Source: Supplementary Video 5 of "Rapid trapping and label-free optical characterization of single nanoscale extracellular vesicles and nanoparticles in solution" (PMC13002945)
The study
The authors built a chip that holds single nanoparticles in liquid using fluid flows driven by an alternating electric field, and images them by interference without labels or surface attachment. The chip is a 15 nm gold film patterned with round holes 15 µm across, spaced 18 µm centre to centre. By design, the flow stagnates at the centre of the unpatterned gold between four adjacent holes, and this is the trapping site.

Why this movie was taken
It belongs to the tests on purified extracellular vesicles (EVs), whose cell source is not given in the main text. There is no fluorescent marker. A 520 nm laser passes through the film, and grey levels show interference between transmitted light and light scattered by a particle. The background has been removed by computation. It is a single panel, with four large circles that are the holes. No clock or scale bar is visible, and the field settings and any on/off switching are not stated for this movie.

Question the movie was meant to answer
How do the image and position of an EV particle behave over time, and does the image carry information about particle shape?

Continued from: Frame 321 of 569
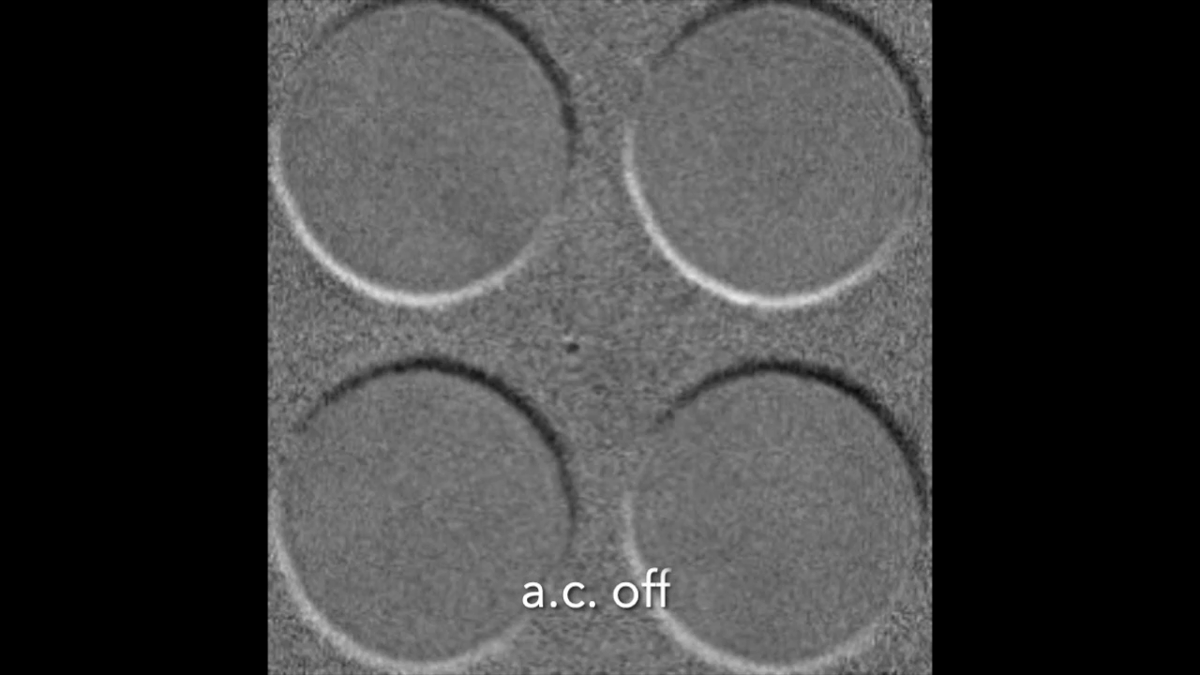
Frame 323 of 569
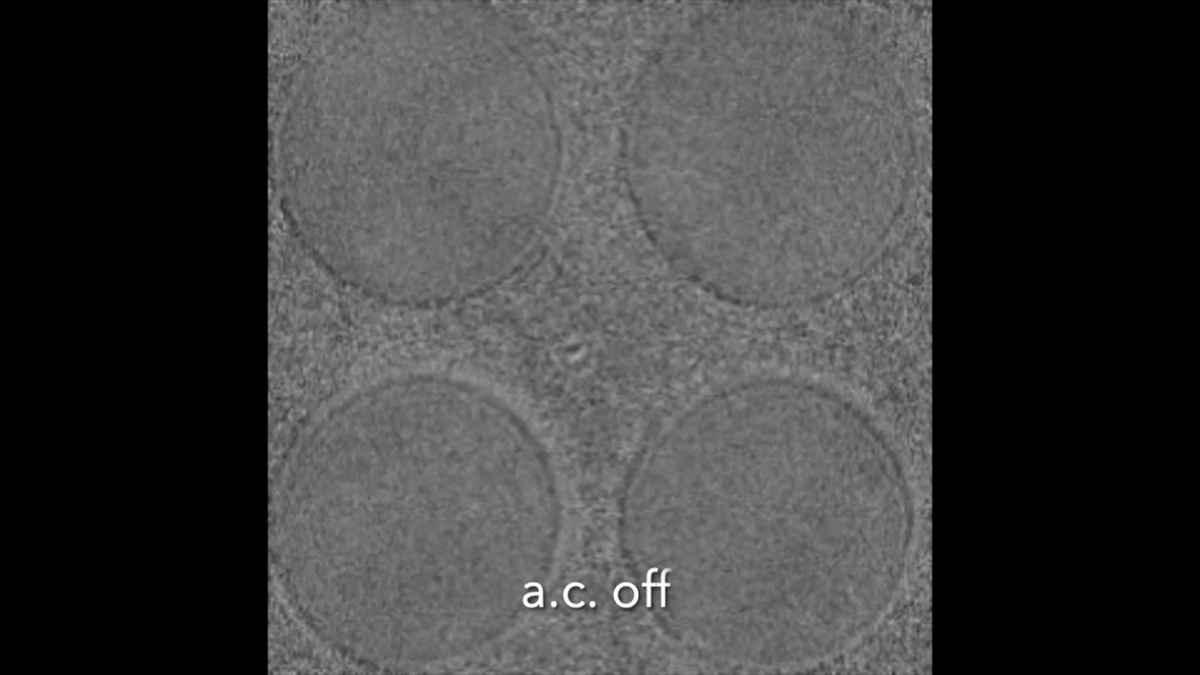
The vesicle particle is still lingering untrapped about 1.6 µm from the stagnation point, and its scattering keeps the same sense. Its compact dark core flattens into a short, tilted dark bar between bright flanks, the lower one a brighter streak, while its position shifts by only about 0.3 µm. The bright streak is best read as part of the surrounding ring, so the vesicle has not clearly crossed focus; a small Brownian change in height would suffice.

The hole rims fade at the same time, from one-sided shading to thin, nearly even dark outlines. That evenness suggests a small focus change of the chip itself, which could distort the particle's image without the vesicle moving. My earlier use of steady rim polarity as a control was too strong, since opposite-sided shading mainly reports sideways shift, not focus. The tilt would fit an elongated vesicle, but one view at this noise cannot establish shape.

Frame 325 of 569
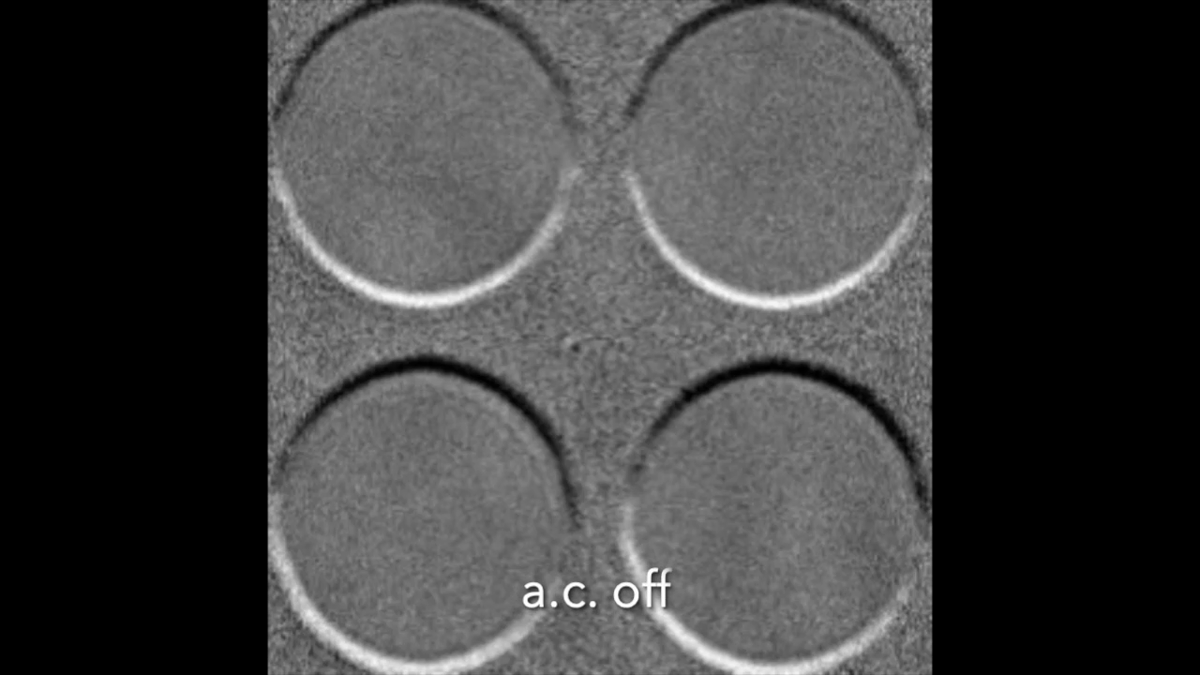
The vesicle particle is still untrapped and lingering, and no lasting change in its scattering has occurred. The tilted dark bar rounds into a dark core with broken bright flanks, then becomes a small dark dot with a faint fleck, about 1.4 µm from the stagnation point. Its position shifts by only about 0.3 µm, comparable to its recent jiggling, so Brownian motion suffices and a tether or slow diffusion near the gold stays possible.

The dark core is already clear while the hole rims are weak; their strong one-sided shading returns afterward, probably because the chip image shifts against the subtracted background. The rim recovery therefore does not create the dark core, although small focus changes could still contribute. The tilt was gone within a frame, so it gives no evidence of elongation. The dot's smaller, fainter look also coincides with changed background grain, so vesicle shape remains unresolved.

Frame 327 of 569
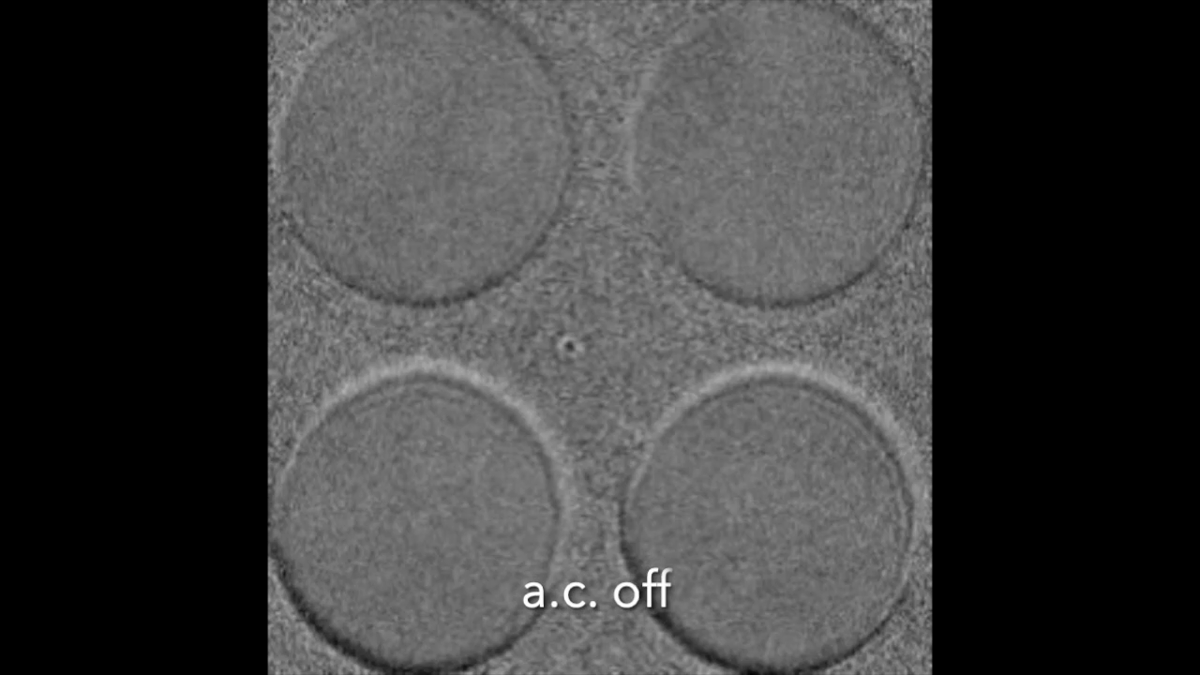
The vesicle particle is still untrapped and lingering, with no lasting change in where it is or how it scatters. Its small dark dot weakens into faint bright flecks, then returns as a clear dark core in a nearly complete bright ring, about 1.7 µm from the stagnation point. The net shift is only about 0.3 µm, within its recent jiggling, so Brownian motion with small height changes suffices. A tether or hindered motion near the gold is still not excluded.

The hole rims pass from strong one-sided shading to weak, reversed shading, yet the core is dark at both ends. This supports the core as the particle's own interference signal, although small focus changes of the chip could still sharpen the ring. The quick recovery suggests the smaller, fainter dot seen last time was not a smaller vesicle. The nearly round ring gives no clear sign of elongation, and its width reflects diffraction and focus rather than vesicle size.

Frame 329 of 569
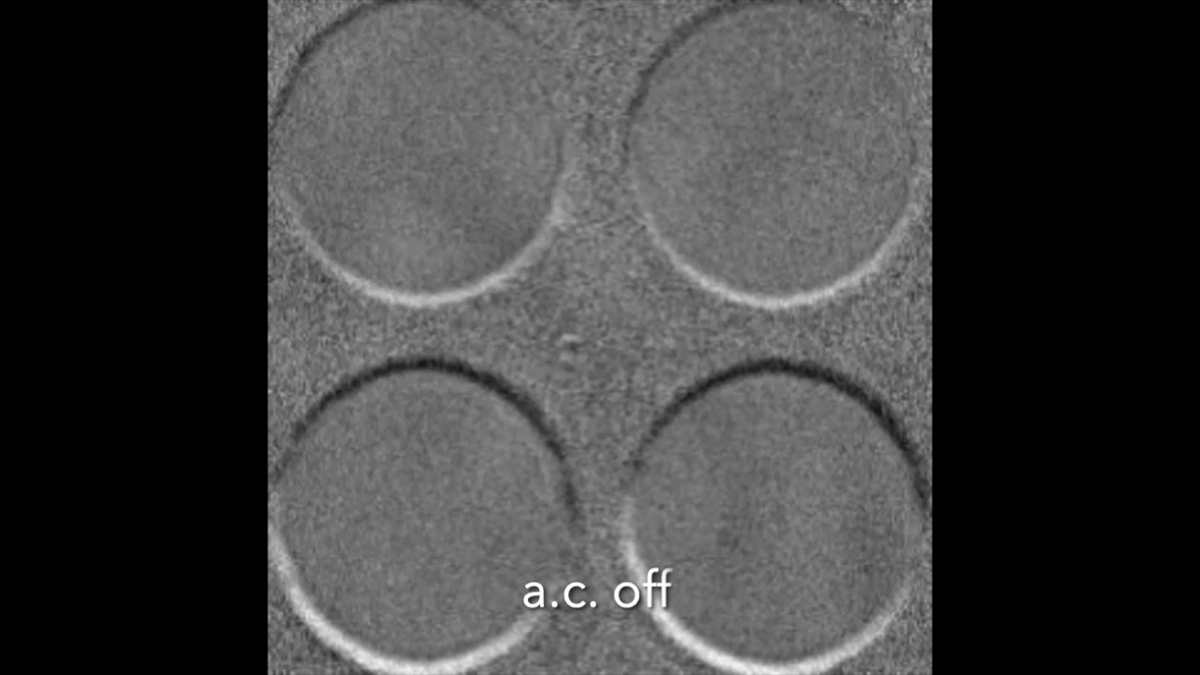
The vesicle particle is still untrapped and lingering about 1.5 µm from the stagnation point, with no resolved displacement. Its dark core and bright ring weaken to a partial ring, then to level bright flecks barely above the noise. A small height change could lower its interference contrast this way, but the loss is as brief as earlier flickers that recovered, so it shows neither departure nor break-up.

The hole rims reverse to strong shading as the particle fades, and the upper and lower holes change unequally, which suggests chip vibration during line-by-line image capture. Such motion could smear or distort the weak particle image, so the level flecks are not evidence of an elongated vesicle that has turned. My last note treated the core as largely independent of rim changes; this joint change makes that less secure. Staying in place still fits slow diffusion near the gold or a tether.

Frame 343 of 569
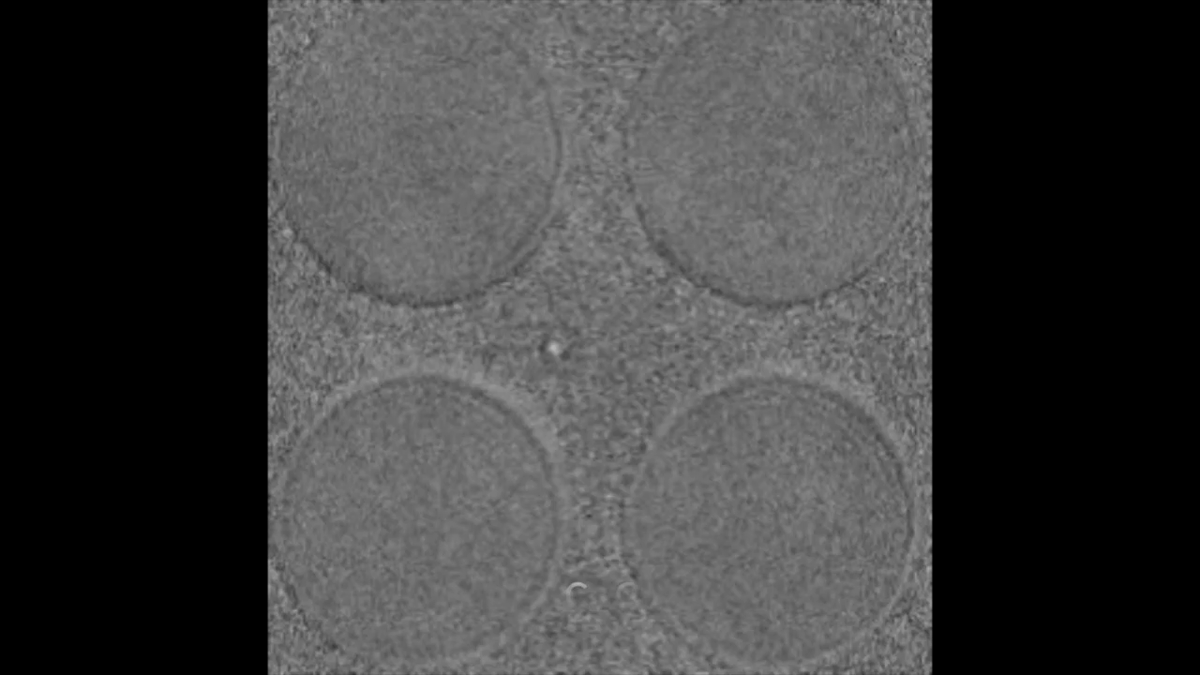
The vesicle particle is probably still diffusing without a restoring flow, and it has begun to leave the patch where it lingered. It moves outward by about 0.8 µm, mostly late in the interval, ending roughly 2.2 µm from the stagnation point. That exceeds its recent jiggling and weakens the case for a short tether or lasting sticking, though a longer flexible link remains possible.

Its height has probably changed too: faint flecks give way to a small bright ring with a dark core, then to a compact bright spot. Brownian motion through focus would explain this phase reversal. However, the final spot coincides with weak, even hole rims, as the short-lived streak did, so a focus change of the chip may contribute.

The "a.c. off" label fades during this drift, but its loss does not show that the field is back, and the particle shows no inward return yet. The round spot gives no clear evidence of elongation.

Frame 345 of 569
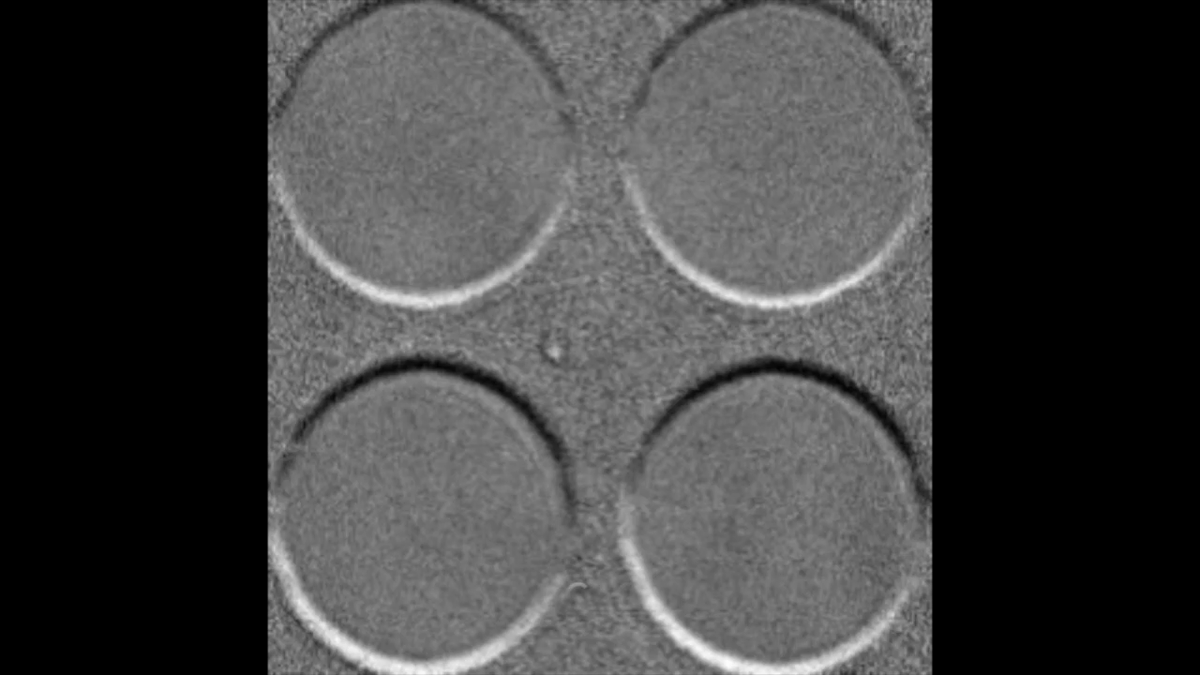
The vesicle particle has not clearly moved. It stays roughly 2.3 µm from the stagnation point, with no inward return that would suggest the trapping flow has resumed, and the missing label still leaves the field state unknown. Its apparent shift is at most about 0.2 µm. The hole rims strengthen to dark on one side and bright on the other, as expected if the more transparent holes shifted slightly in that same direction, so chip motion could account for some or all of it.

The particle's core stays bright as the rims go from weak and even to strongly shaded. This weakens my last suggestion that a chip focus change produced the bright spot, and favours a real change in the vesicle's height. The spot then dims and gains a partial dark flank, which slight further height drift or image shift could cause. This asymmetry is too brief and too near the noise to report vesicle shape.

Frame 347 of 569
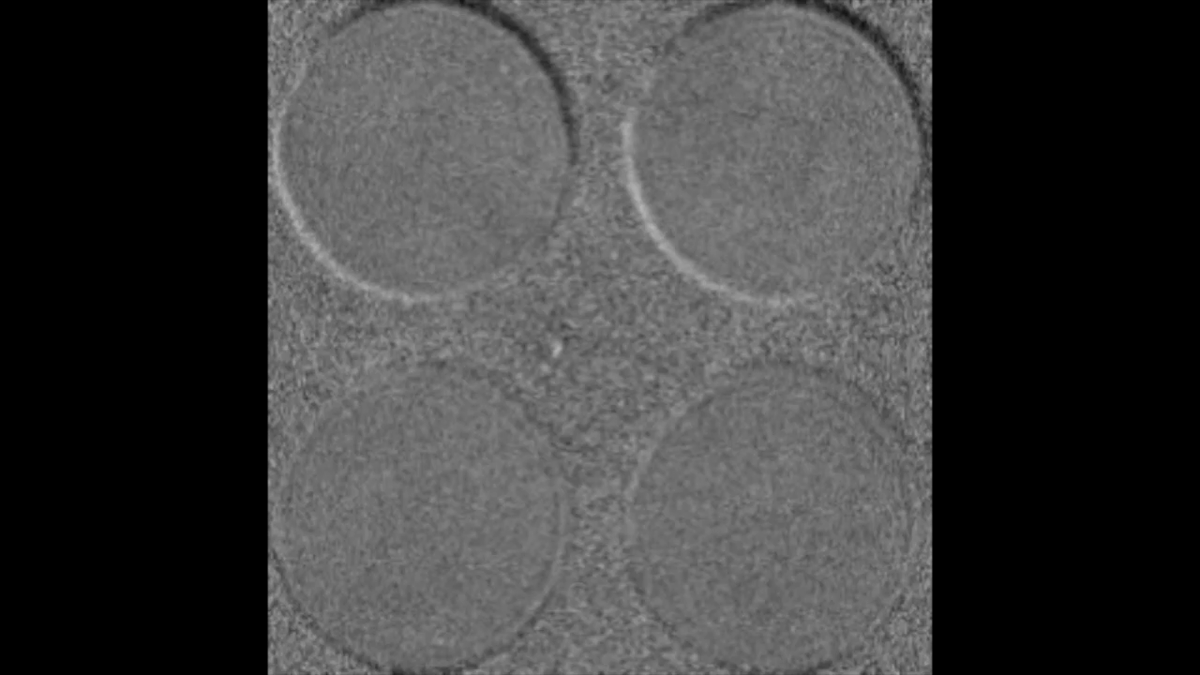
The vesicle particle shows no resolved movement and stays roughly 2.2 µm from the stagnation point. It drifts by about 0.2 µm at most, in the direction the chip image itself appears to shift back as the strong hole-rim shading fades, so even this small step need not be the vesicle's own. There is no clear inward return, and with no label visible the field state stays unknown.

Its core stays bright while the rims go from strong shading to almost none, then to partial shading on the upper holes only. This modestly strengthens the reading that the vesicle now sits at a different height, where its scattered wave adds to the transmitted light. The partial dark flank seen last time fades, and the spot ends smaller and slightly elongated beside a faint fleck. That form is close to the noise and appears while the upper and lower holes again change unequally, so it is not evidence of rotation or of an elongated vesicle.

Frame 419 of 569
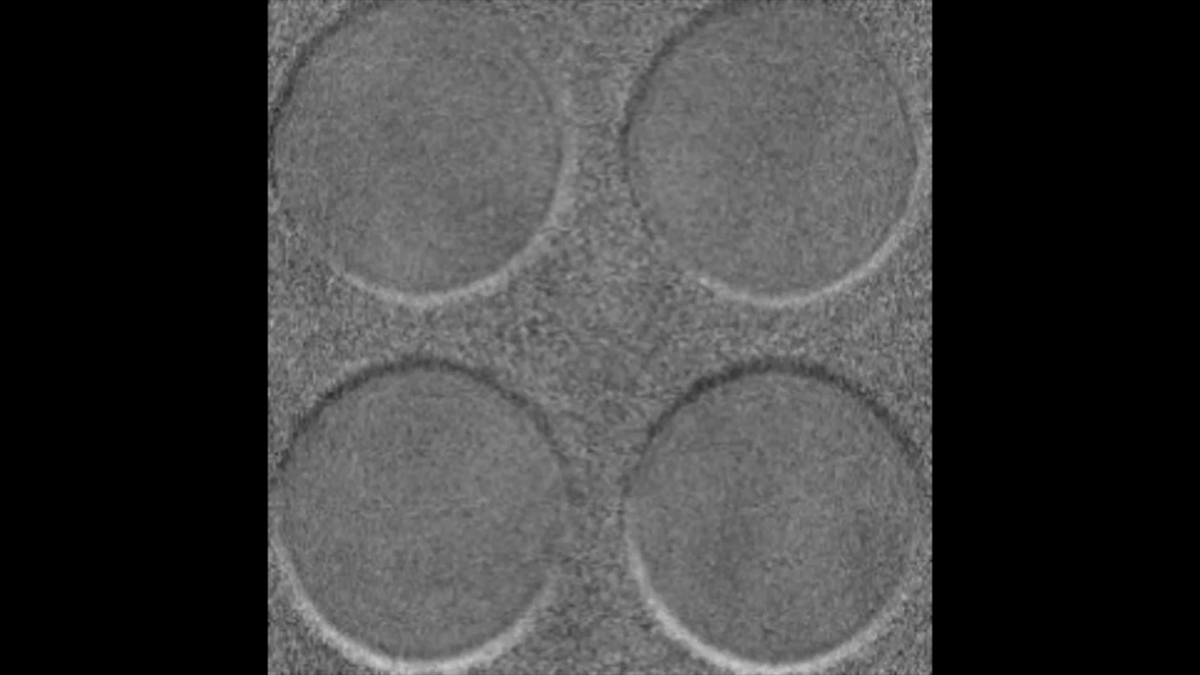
The vesicle particle is still diffusing without a restoring flow: it moves outward along the gold, then wanders in the gap between two neighbouring holes. By about frame 374 it has gone from about 2.3 to 3.3 µm from the stagnation point. It then stays near that distance, apart from one brief inward excursion, while sliding about 1.3 µm sideways to the direction of the trap. These excursions make the short tether I considered earlier unlikely. With the label gone, the lack of lasting inward return suggests effective trapping has not resumed.

Meanwhile the bright spot weakens, becomes a faint ring and then a dark core in a bright ring, which lasts for about 50 frames and fits another change in height through focus. At the end the dark core weakens almost to the noise at the place where it has just been seen, about 3.4 µm out, so this is a dip in contrast, not a departure. Similarly strong rim shading just before did not hide it, which favours height drift. Nothing suggests vesicle rupture. The dark core looks upright and stretched in some of the last frames, but over the longer dark phase it is no more elongated than noise allows, so shape remains unresolved.

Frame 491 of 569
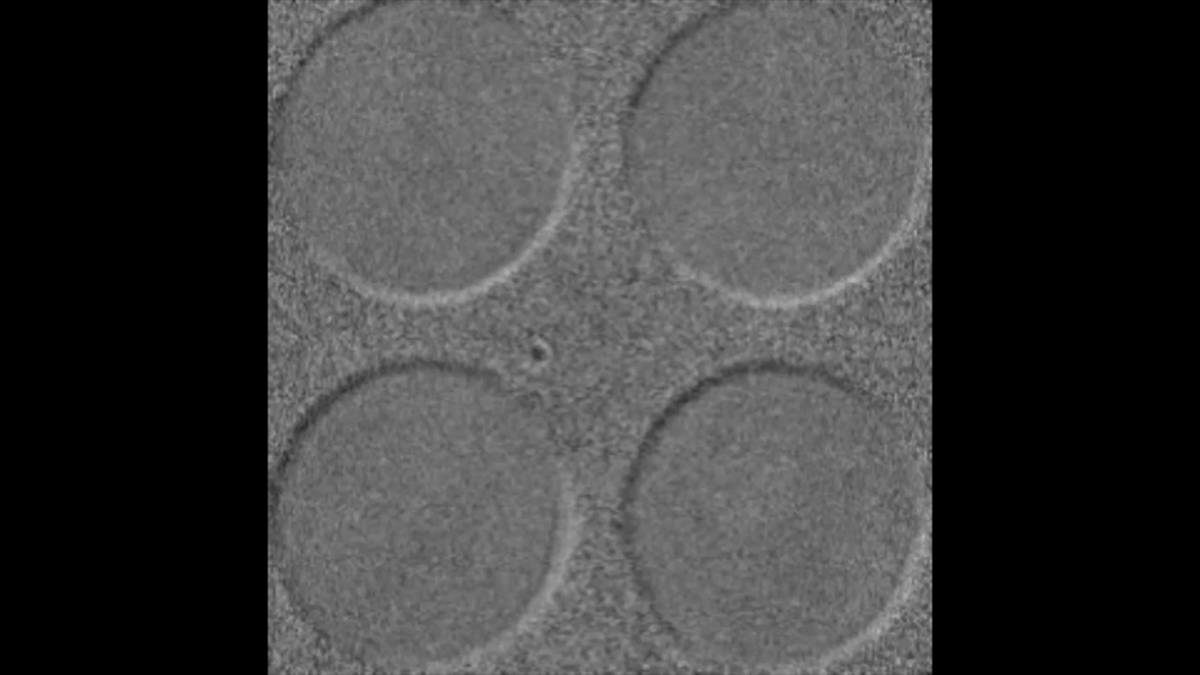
The vesicle particle stays untrapped and visible for most of this interval while its height keeps changing. It regains a clear dark core in a bright ring within a few frames, at the place where it had dimmed about 3.4 µm from the stagnation point, so it is almost certainly the same particle. It then fades and flickers as a small bright spot, returns as a dark core in a small ring, weakens again, and finally settles as a strong dark core with a bright ring. Diffusion up and down through focus would explain these reversals. The final dark core persists while the hole rims go from weak to strong shading, so image shift does not create it.

Sideways, the particle drifts out to about 4.1 µm before moving roughly 1 µm back, ending about 3.2 µm from the stagnation point. That inward run could be an early effect of restored flow, but free diffusion took steps as large, and no label gives the field state. The ring is at times brighter on one side, but this is too close to the noise to establish vesicle shape.

